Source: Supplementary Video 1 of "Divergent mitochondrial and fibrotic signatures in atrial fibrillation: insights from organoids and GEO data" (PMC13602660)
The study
The authors grow human atrial organoids from induced pluripotent stem cells, embed them in Matrigel, and expose them for 24 h to fast electrical pacing (FP; 3 Hz, 10 V, 5 ms biphasic pulses) or 1 μM angiotensin II (AngII) as models of atrial fibrillation stress, with untreated controls.

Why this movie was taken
It belongs to the contractility assay. Organoids were filmed live in transmitted light at 60 frames per second for 30 s, and videos were analysed with MUSCLEMOTION. No fluorescent marker is described. The paper describes the pseudo-colour as contraction intensity (purple low, yellow/red high), but in these frames the colours may simply follow image brightness. The caption covers control, FP and AngII; the first and last frames show one unlabelled organoid, so its condition is uncertain. No clock or scale bar is visible; playback speed relative to real time is unknown.

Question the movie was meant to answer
How does the organoid move as it beats, in rhythm, extent and location, for comparison between conditions?

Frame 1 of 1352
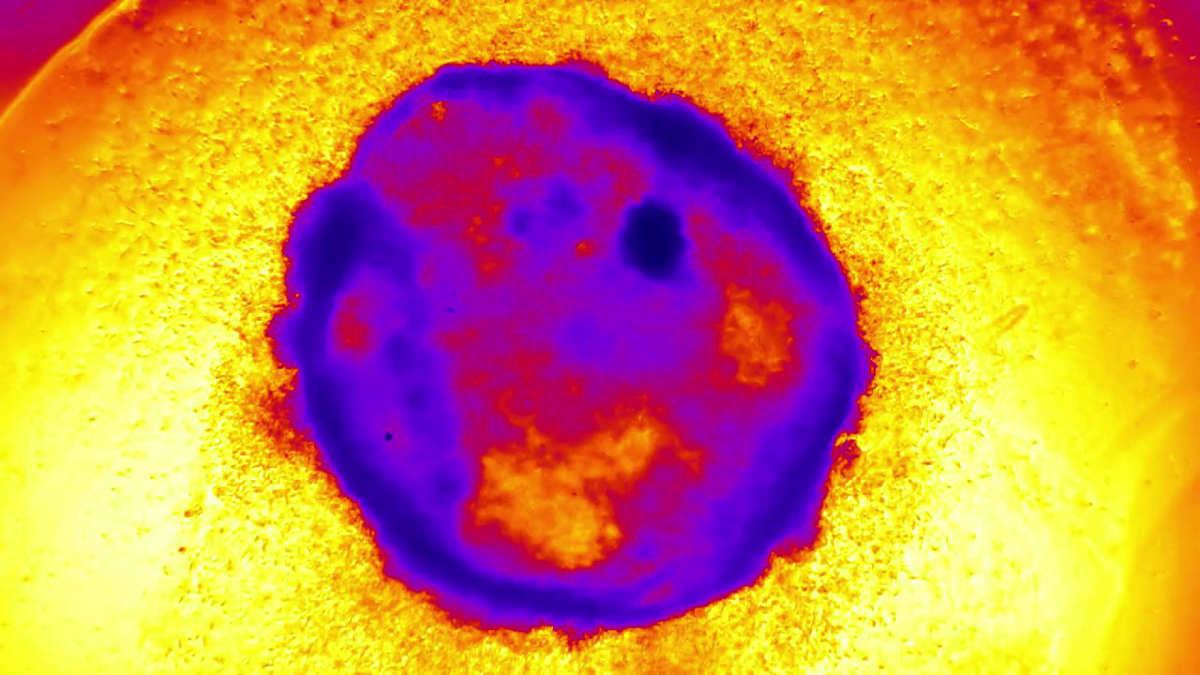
This is a human atrial organoid grown from induced pluripotent stem cells: a small ball of heart tissue embedded in Matrigel, probably cardiomyocytes with some stromal cells. In cardiac tissue generally, pacemaker-like cells depolarise spontaneously, gap junctions pass the action potential from cell to cell, calcium entry triggers further release from the sarcoplasmic reticulum, and sarcomeres shorten until calcium is pumped back. Because the cells are coupled, a healthy organoid should pull inward and relax as one unit. The experiment asks whether a day of fast pacing or angiotensin II, both stresses linked to atrial fibrillation, disturbs that beat's rhythm, extent or spread; which treatment this organoid received is not shown.

The organoid is an intact, roughly round body with a continuous rim that blocks much of the light, consistent with a thick or compact wall. Inside, a few patches transmit more light, so the tissue there is probably thinner or cavity-like, while one compact, very opaque spot could be dense or dead cells, or pigment. The cell-poor gel outside sits at the top of the colour scale, so the scale here tracks transmitted light rather than contraction. One frame cannot say whether the muscle is contracted or at rest; displacement of the rim and internal landmarks will have to show that.

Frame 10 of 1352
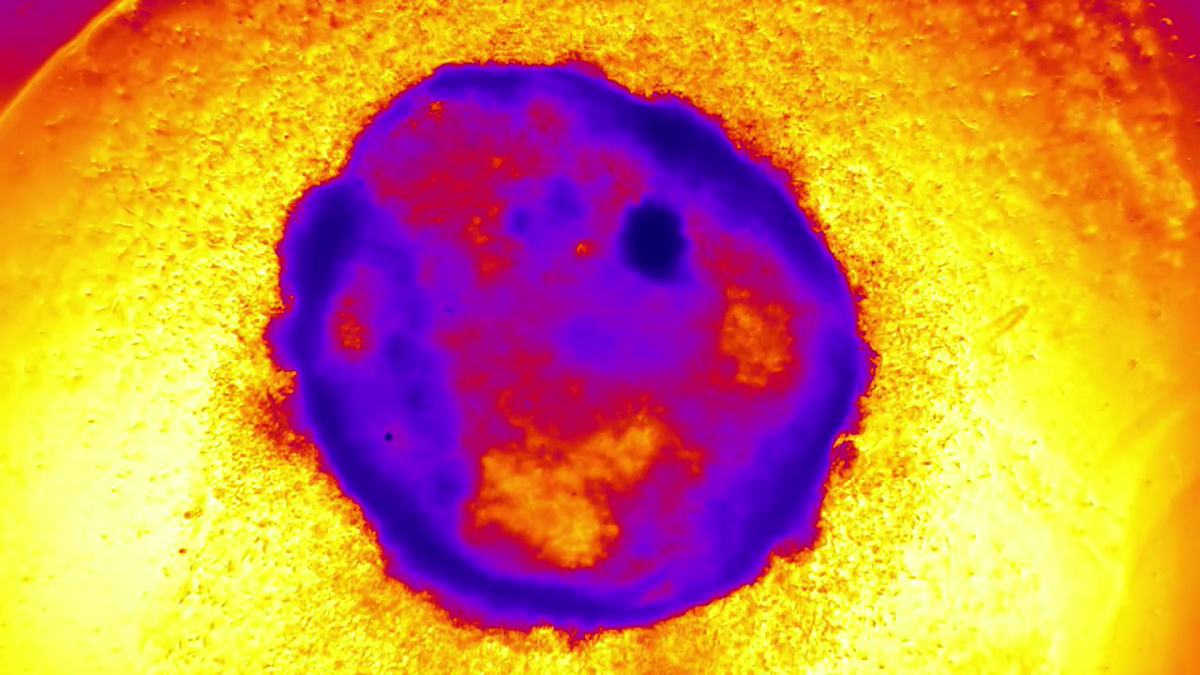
The muscle in the organoid's upper-left wall finishes a contraction and relaxes. It tightens slightly further until about frame 4, then moves back outward into the gel by frames 7–10, and its broad opaque band narrows, as expected when shortened, thickened muscle lengthens and thins. The small translucent patch just inside it also becomes slightly clearer. Underneath, calcium is presumably being pumped back into the sarcoplasmic reticulum, cross-bridges are letting go, and the stretched gel and tissue are recoiling. The first frame therefore caught this region close to its peak.

The rest of the organoid does not follow it. As the upper-left wall lets go, the lower-right wall pulls in slightly and is contracted by frame 10, and the wall beside the opaque spot starts to shorten too. These strokes are much smaller. They could be a slow wave of excitation leaving the upper-left muscle, passive recoil as that muscle releases, or separate groups of cells firing on their own; one beat cannot separate these.

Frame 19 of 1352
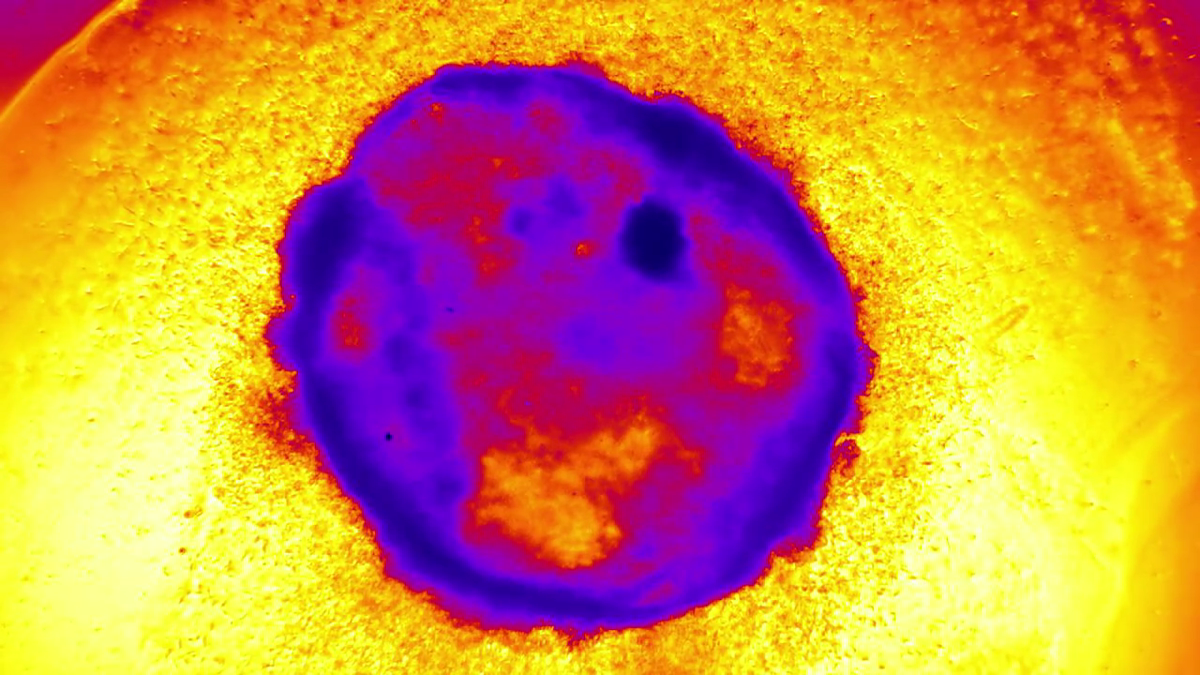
The upper-left muscle is now resting between beats, but other parts of the organoid are contracting. The upper-left wall holds the outward position it reached in the last interval, which fits muscle that has finished relaxing. Meanwhile the wall beside the opaque spot completes a small contraction, deepest at about frame 13 and released by about frame 19. The lower-right wall relaxes from its stroke at frame 10, and part of the opposite wall twitches faintly at about frame 16.

These strokes shift the rim far less than the upper-left beat does and are easy to miss, yet each has its own place and its own moment. In well-coupled cardiac tissue generally, gap junctions carry one action potential through all the muscle almost together. Here activity is spread out, either because excitation crawls slowly from one region to the next or because the regions are driven by separate pacemakers. Passive recoil is now less likely, since the upper-left wall is still while these walls shorten. A second cycle will show which.

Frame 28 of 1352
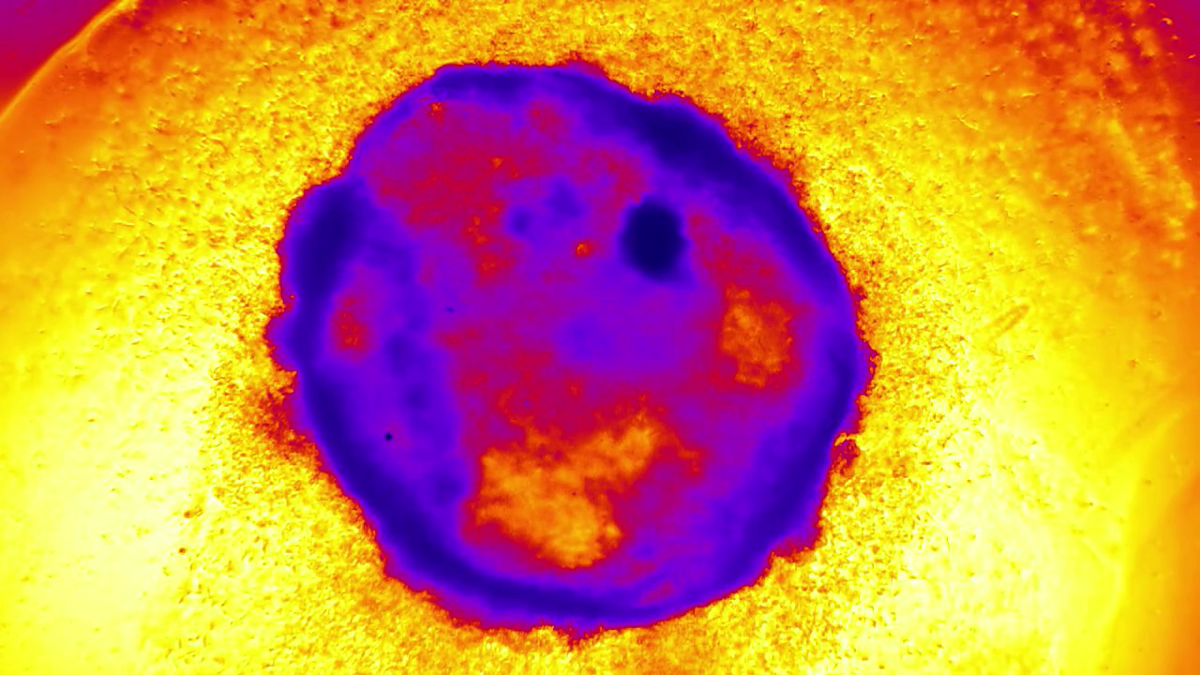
The organoid is nearly still, with the upper-left muscle continuing its rest. That wall keeps its relaxed, outward position, and the smaller contractions beside the opaque spot and in the lower-right wall have also died away by about frame 22. This is the quietest moment so far: most of the muscle happens to be relaxed at once. By frame 28 the opposite wall may just be starting to tighten.

The resting muscle is presumably in diastole, with low calcium and few cross-bridges pulling; slow depolarisation of pacemaker-like cells could be under way without moving anything. If these frames follow one another at the recorded 60 per second, the upper-left wall has gone about 0.4 s since its last peak without contracting again. That is longer than one cycle of a 3 Hz rhythm (0.33 s), so this wall is not following such a rate mechanically here. The playback timing is unknown, so this neither identifies the treatment nor gives a beat rate.

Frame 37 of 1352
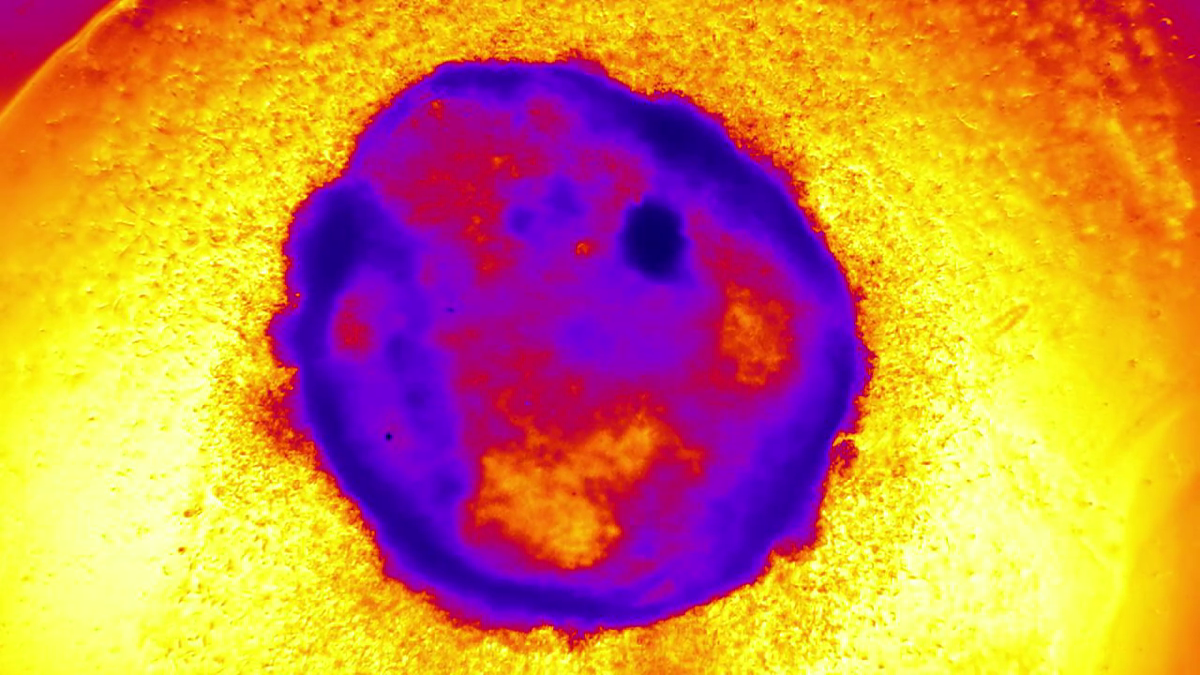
The organoid contracts again, but its regions fire one by one. The opposite wall and the lower-left rim have pulled in by frame 31, while the upper-left wall is still at rest. The lower-right wall follows by frame 34, and the upper-left muscle starts after frame 31, is well into its stroke at 34 and is near its peak by 37, when the wall beside the opaque spot contracts too. The upper-left stroke is by far the largest, moving its rim inward by over 1% of the organoid's diameter; its opaque band thickens and dims the neighbouring thin patch. Presumably action potentials have released calcium and engaged cross-bridges in each region.

The top rim shifts slightly outward as the upper-left wall pulls in, probably pushed by displaced tissue or fluid.

The lower-right wall last contracted at about frame 10, some 24 frames ago, while the upper-left wall last peaked at about frame 4, some 32 frames ago. The order of firing has also changed: the lower-right wall followed the upper-left wall before and slightly precedes it now. A single wave spreading from one pacemaker would keep the same order, so separate pacemaking groups are more likely.

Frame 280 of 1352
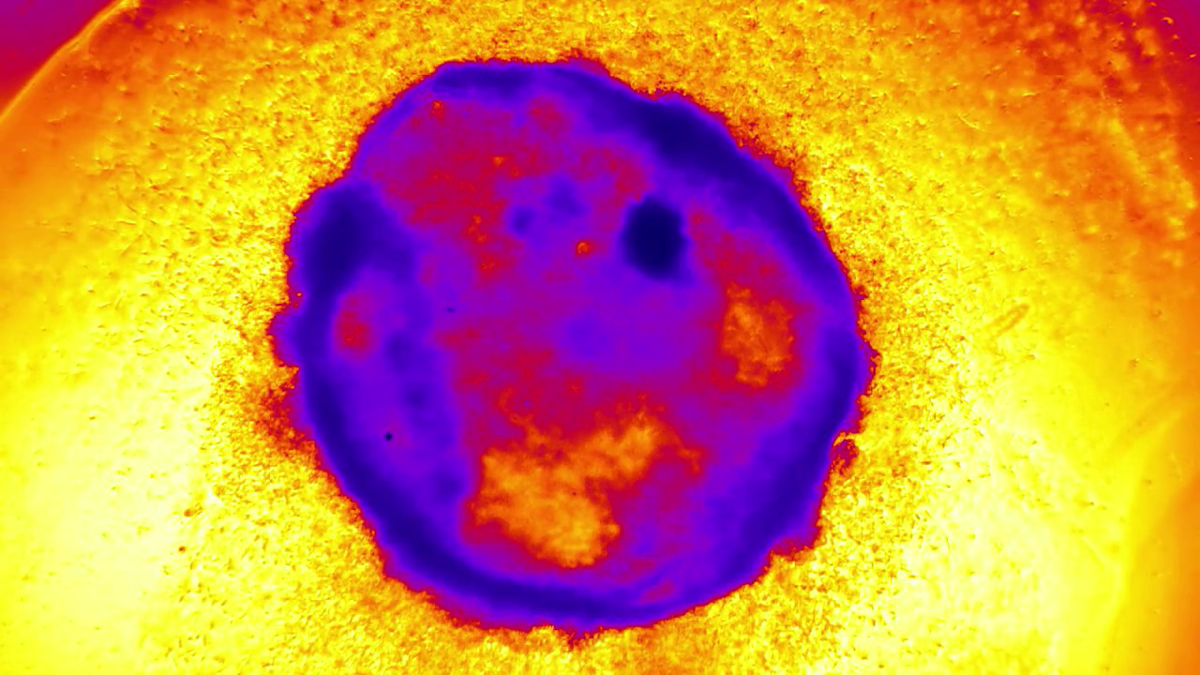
The organoid is beating as several separate muscle groups, each with its own rhythm, rather than as one unit. The upper-left muscle remains the strongest, with the same thickened band and shaded neighbouring patch at its peak and no sign of fatigue. It has made seven cycles since frame 33, about 35 frames each. Over the same stretch the lower-right wall contracts about every 24 frames, the wall beside the opaque spot about every 26–27, the opposite wall about every 36, and the tissue between the upper-left wall and the top rim about every 42–43.

The latest upper-left cycle shows this. That wall peaks at about frame 244, releases by 250–253, rests until 277 and peaks again at 280. While it rests, the opposite wall contracts at about 253, the lower-right wall at 256, the tissue near the top rim at 259 and the wall beside the opaque spot at 274. The lower-right wall contracts again together with the upper-left at 280, but by coincidence of rhythms. Weak electrical coupling between islands of muscle, perhaps separated by stromal cells, would explain this; the movie cannot show the cause.

The upper-left wall shortens in about 3–4 frames and releases in about 6–8, which fits rapid calcium release and slower reuptake.

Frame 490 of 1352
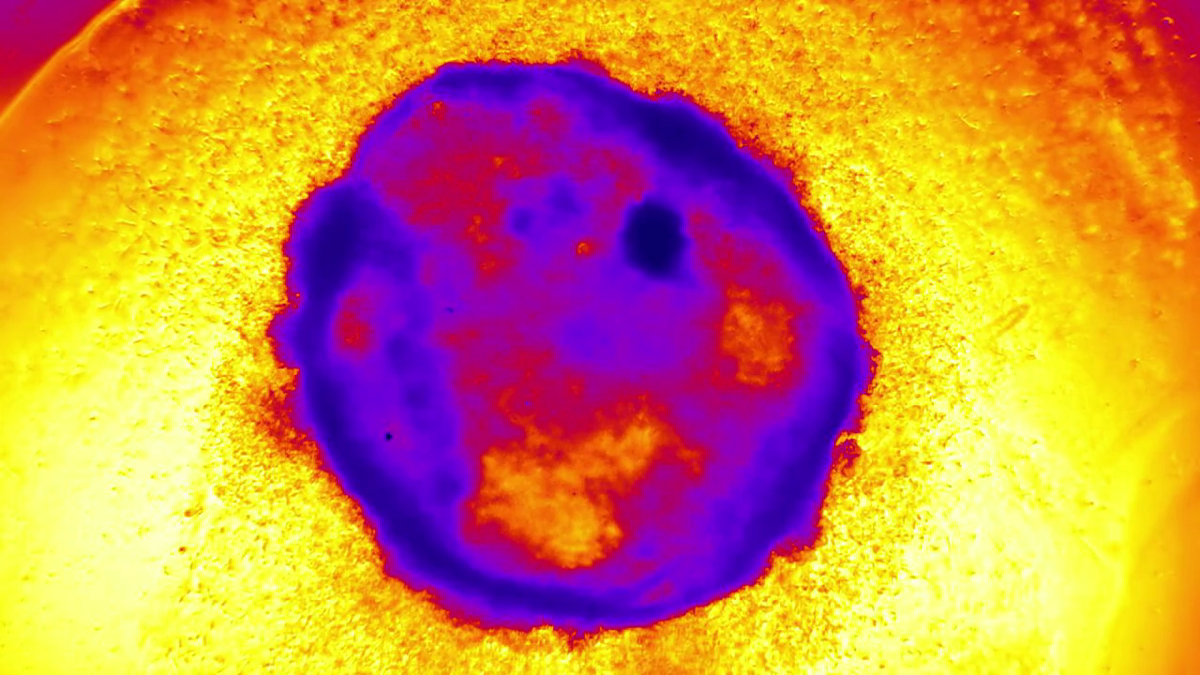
The organoid's muscle groups stay out of step, with no sign that the strongest one is capturing the others. The upper-left wall peaks at about frame 456, relaxes by 463–466, rests through 487 and is partway through its next shortening at 490, which explains why its band is slightly less thick than at frame 280. It has completed six more cycles of about 35 frames, with an unchanged stroke and resting position.

During that rest the other groups fire in a new order: the opposite wall and the tissue near the top rim at about frame 472, the lower-right wall and part of the lower-left rim at about 475, and the wall beside the opaque spot at about 481. In the earlier cycle these regions were arranged differently around the upper-left beat. This drift of relative timing is what independent pacemakers would give, and argues against one wave delayed along a slow path, which would keep the order fixed.

Each group still relaxes fully between its own beats, so calcium reuptake is presumably adequate locally. What fails is the spread of excitation between groups, or the ability of one pacemaker to entrain the rest. The pattern does not by itself reveal which treatment this is.

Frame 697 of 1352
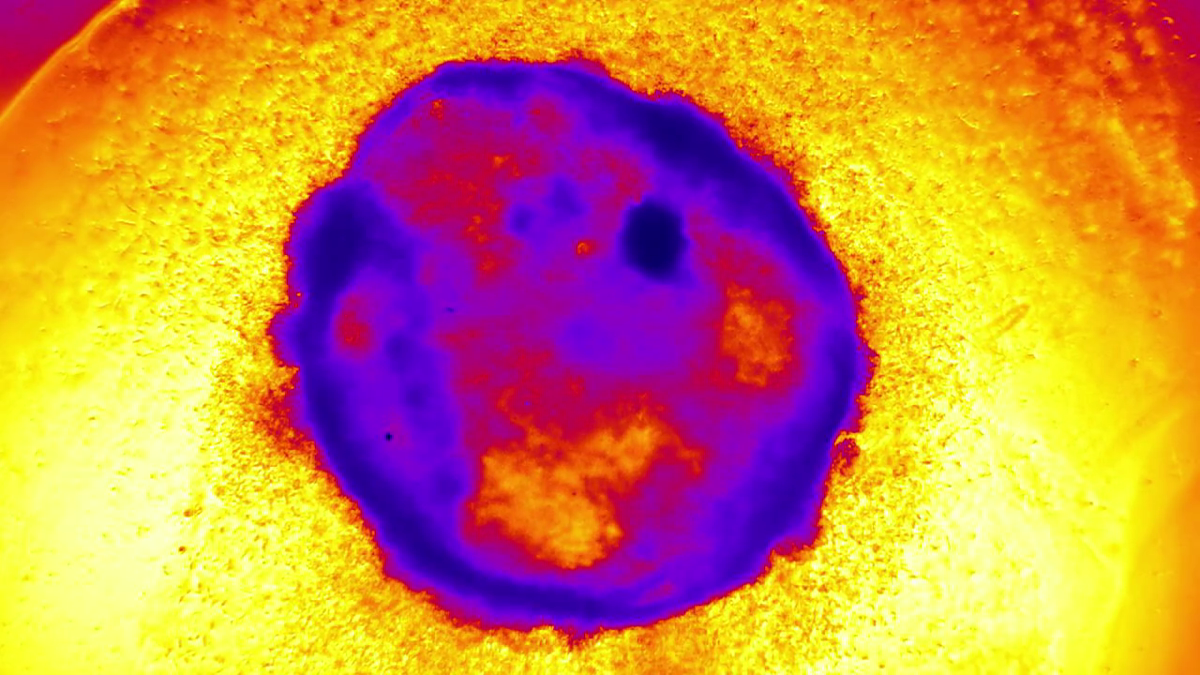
About halfway through, the organoid's beat remains split among the same muscle groups. The upper-left muscle still has the largest stroke: it peaks at about frame 661, is relaxed by 667–670, rests through 694 and has contracted again at 697. Its shortened wall again thickens and shades the adjoining thin patch. It completes six more cycles since frame 490, at 34–35 frames each, or about 1.7 Hz if playback is real time.

The smaller groups go on at their own rates. The lower-right wall contracts at about frames 667–670 and again at 691–694, the wall beside the opaque spot at 670 and 697, and the opposite wall, the lower-left rim and the tissue near the top rim all at about 682, while the upper-left wall is at rest. That near-coincidence at 682, and the shared stroke at 697 of the upper-left wall and the wall beside the opaque spot, come from rhythms of different length drifting past each other; these regions were well apart in time around frame 490.

Calcium cycling and energy supply are presumably adequate within each group, though neither is measured. The treatment remains unknown.

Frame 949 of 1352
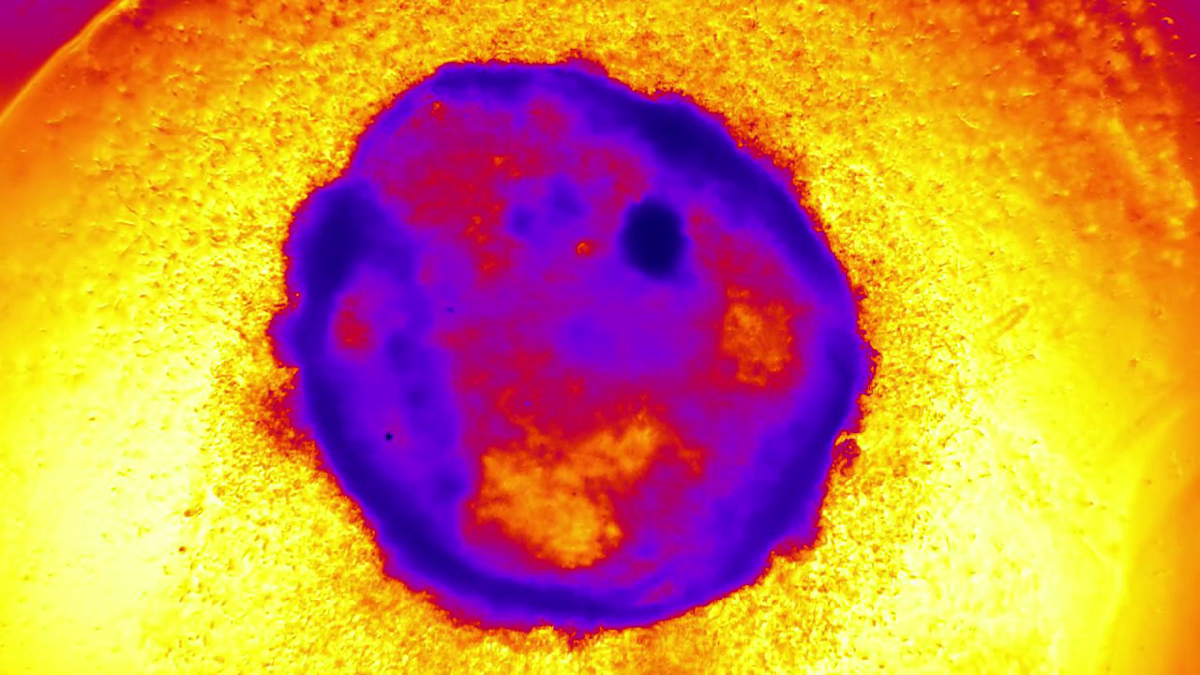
The upper-left muscle keeps a steady beat with no loss of stroke or gain in resting tension, but it still does not lead the rest of the organoid. Its wall peaks at about frame 913, has relaxed by 922, rests with its opaque band narrow through 943, peaks at about 946 and has begun to release by 949. It has completed seven more cycles since frame 697 and 26 since frame 33, averaging 35 frames, with cycles differing by only a few frames.

While that wall rests, most of the other groups contract within a few frames of each other: the opposite wall at about frame 931, the lower-right wall and the wall beside the opaque spot at 934, and the tissue near the top rim and the lower-left rim at 937. For a moment nearly all the organoid except its strongest muscle is contracting. Because their rates differ, this is probably chance alignment rather than synchronisation. The strongest muscle therefore pulls against tissue that is relaxed or relaxing, and rests while the others shorten, so the organoid would make a poor pump even though each group beats regularly.

At 60 frames per second the upper-left rate is about 1.7 Hz; if these 1352 frames span the full 30 s recording it is about 1.3 Hz. The treatment remains unknown.

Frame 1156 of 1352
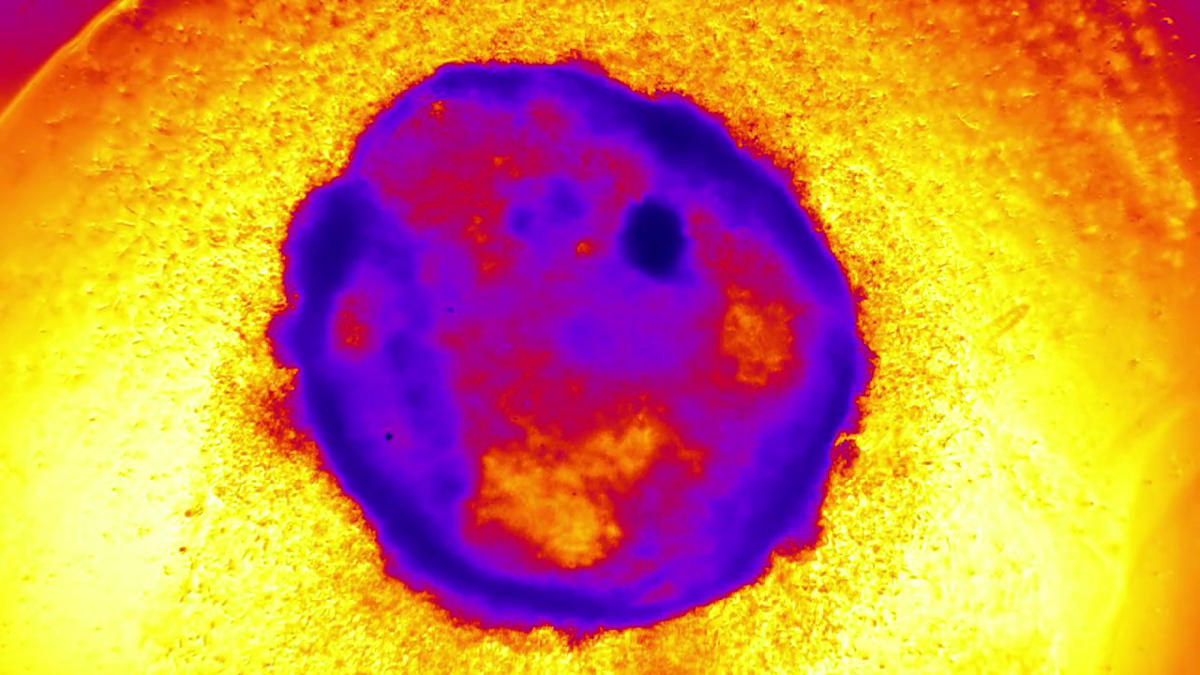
The organoid keeps its divided rhythm, and the upper-left muscle is already relaxing from its newest beat. That wall peaks at about frame 1117, is nearly released by 1126, rests through 1147 and peaks again at about 1153, so at 1156 it is about half relaxed and its band is thinner than at frame 949. The beat occupies roughly a third of the cycle, leaving ample time for calcium reuptake and re-lengthening.

The other groups contract at different points of that cycle: the wall beside the opaque spot at about frames 1123 and 1147, the lower-right wall at 1126 and 1150, the lower-left rim at 1135, and the tissue near the top rim and the opposite wall from about 1147. The upper-left muscle has made six more cycles of about 35 frames, or 32 since the first observed onset, while the faster lower-right wall has made many more. Neither has pulled the other toward its own rate, so coupling between them must be weak or absent. Scar-like matrix, stromal cells or missing gap junctions could each do this, and the movie cannot choose between them.

